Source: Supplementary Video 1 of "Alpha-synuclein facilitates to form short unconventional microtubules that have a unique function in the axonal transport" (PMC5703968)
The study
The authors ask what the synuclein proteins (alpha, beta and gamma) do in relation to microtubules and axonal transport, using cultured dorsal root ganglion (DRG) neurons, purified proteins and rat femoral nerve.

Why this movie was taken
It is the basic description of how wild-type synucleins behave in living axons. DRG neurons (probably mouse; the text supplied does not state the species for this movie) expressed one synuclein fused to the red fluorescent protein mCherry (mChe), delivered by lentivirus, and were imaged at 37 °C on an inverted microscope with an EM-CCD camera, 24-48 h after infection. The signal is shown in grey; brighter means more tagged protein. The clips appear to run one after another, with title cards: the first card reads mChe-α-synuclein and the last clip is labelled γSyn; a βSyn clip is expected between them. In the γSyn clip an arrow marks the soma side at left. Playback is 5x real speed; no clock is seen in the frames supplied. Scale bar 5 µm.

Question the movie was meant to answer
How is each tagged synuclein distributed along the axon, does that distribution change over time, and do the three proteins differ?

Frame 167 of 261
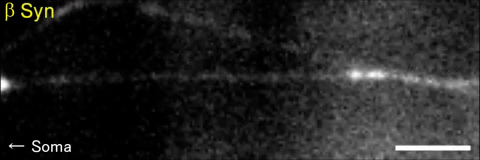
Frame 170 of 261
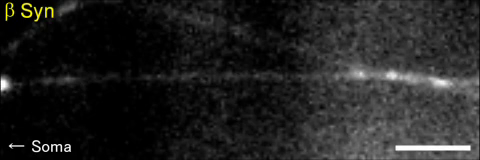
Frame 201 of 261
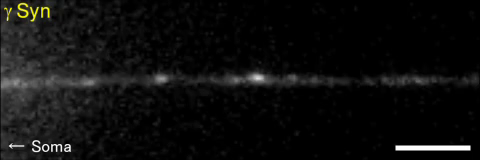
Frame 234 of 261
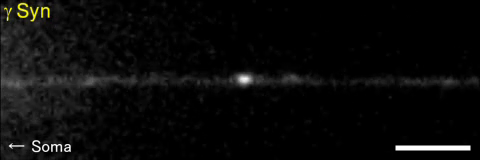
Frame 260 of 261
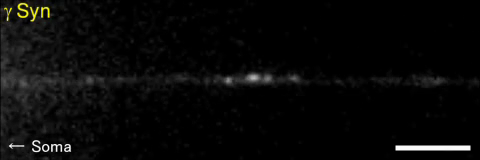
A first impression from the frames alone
The held γ-synuclein cluster may be a roadblock: no tracked cargo is securely seen to pass it. The tracked outward cargoes (203-231, 217-222, 235-245) end at or just before the held cluster or a spot stopped beside it. The spot that leaves it toward the soma goes about 3 µm and stops. On the distal side, a faint inward spot (219-227) is followed by an outward run (227-232) from about the same place, as if it turned back short of the cluster. The fill is present on both sides. A local obstacle, such as a microtubule gap, a stationary organelle or a crowded constriction, would let soluble protein through and stop larger cargo. This goes beyond the notes' 'stopping site'. The weak point is identity: the cargo that reached the cluster near 222 could have merged, crossed and left as the outward spot at 227.

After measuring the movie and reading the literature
Bright γ-synuclein cluster is not a complete block
A bright, slightly wandering cluster of γ-synuclein in one nerve fibre looked like a roadblock in still frames, but in a frame-by-frame plot one of the two outward particles that reached it most likely went straight through without delay, so it is not a complete block, although a leaky one cannot be tested.

What cannot be settled comes first. This is one axon with three outward approaches; there is no marker for microtubules or organelles and no second γ-synuclein clip. A weak or leaky barrier therefore cannot be tested. A complete roadblock can, and it fails.

I plotted position against time at full frame rate and removed the standing signal. One outward particle runs from x=142 at frame 217 to x=448 at frame 232, through the cluster at about 255 and past its companion at 291. Its speed is 17.9 px per frame before and 18.2 across, so no pause is needed. The cluster band brightens at 223-225, then light appears beyond it at 226 and 227. None of 50 time-shifted paths scores as high, and 3 of 1523 same-slope background paths do. Among all straight paths through the zone the best move outward at 14-18 px per frame. Some evidence does not help: in 223-224 the spot is inside the cluster's blur, and the cluster did not clearly broaden. I put the passage at about 88%.

So 1 of 2 outward arrivals passes. The other (203-238) joins the cluster with no visible exit, and a spot leaves toward the soma at 238-239. A third run (235-246) fades beside a stopped spot. The first reader was right about these two.

The distal 'turn-back' is a meeting of two tracks at x about 320 in frame 227. Fainter inward points follow on the cluster side (1 of 50), but whether that particle passed the cluster is not shown.

Stopping is not special to this place. Outward tracks also slow or stop near x=90, 92, 112, 127 and 167, and the cluster itself wanders by 1.5 µm and splits. This fits paused particles in ordinary stop-and-go transport; the cause is inferred. In the α, β, S129A, DIC1 and LysoTracker clips, seven hand-picked tracks go past held spots. They show that passing happens, not how often.

The source paper describes bidirectional movement; Fig. 2, Fig. 3 and Supplementary Figs S3-S5 contain no test of passage. Fig. 2c shows opposite particles passing each other in a γ axon. The nearest work opened, PMC7873188, finds that about 73% of vesicles pass even known microtubule ends. One passage in two arrivals is within what is already known. The finding as proposed, a general roadblock, is refuted by its own stated test; nothing new remains established.

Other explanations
1. Complete roadblock with turn-back on both sides. For: 1 of 2 arrivals stays and a spot leaves toward the soma. Against: the passing track and the crossing at x about 320. About 4%.
2. Leaky or track-specific barrier (microtubule end, organelle, constriction). Not excluded: at known microtubule ends in C. elegans about 73% of vesicles pass, so one passage among two arrivals neither supports nor refutes it. Against its being special here: pauses at five other places. About 30%, compatible with the best explanation.
3. Exchange: the arriving cargo stopped and another spot left at the right moment. For: blur in 223-224, no clear broadening, band stays slightly brighter afterwards. Against: no delay, equal speed. About 8%.
4. Artefact (frame 222 brightening, drift). The track exists well before and after. About 2%.

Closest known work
PMC7873188 (opened by passages): in C. elegans axons synaptic vesicle precursors pause at microtubule ends, about 73% traverse, more traverse at random positions, and reversals are about 5% or less. Same: cargo that mostly passes and sometimes pauses at a fixed site. Differs: species, cargo, and sites known to be microtubule ends. What is left as new here: nothing established. PMC5703968 (source, opened by passages): bidirectional synuclein particles, no position-specific analysis. PMC3103415 and PMC13131845 (not opened, openings only): co-recruitment of vesicles to one axonal site; modelled mitochondrial jams.

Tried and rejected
First kymograph and crop were off the axon, discarded. Cluster width and centroid gave no clear passage signal. An assumed constant-speed inward passage failed (-0.2). Inward continuation of the departing spot at 246-249 not significant. A time-shift null is weak: the mirrored path scored 2.84 at frame 202, so the wider null was run. Fig. 2c not matched to the clip. Tests that could not be run: organelle and microtubule markers, a second γ axon, and enough arrivals to compare stopping rates by position.

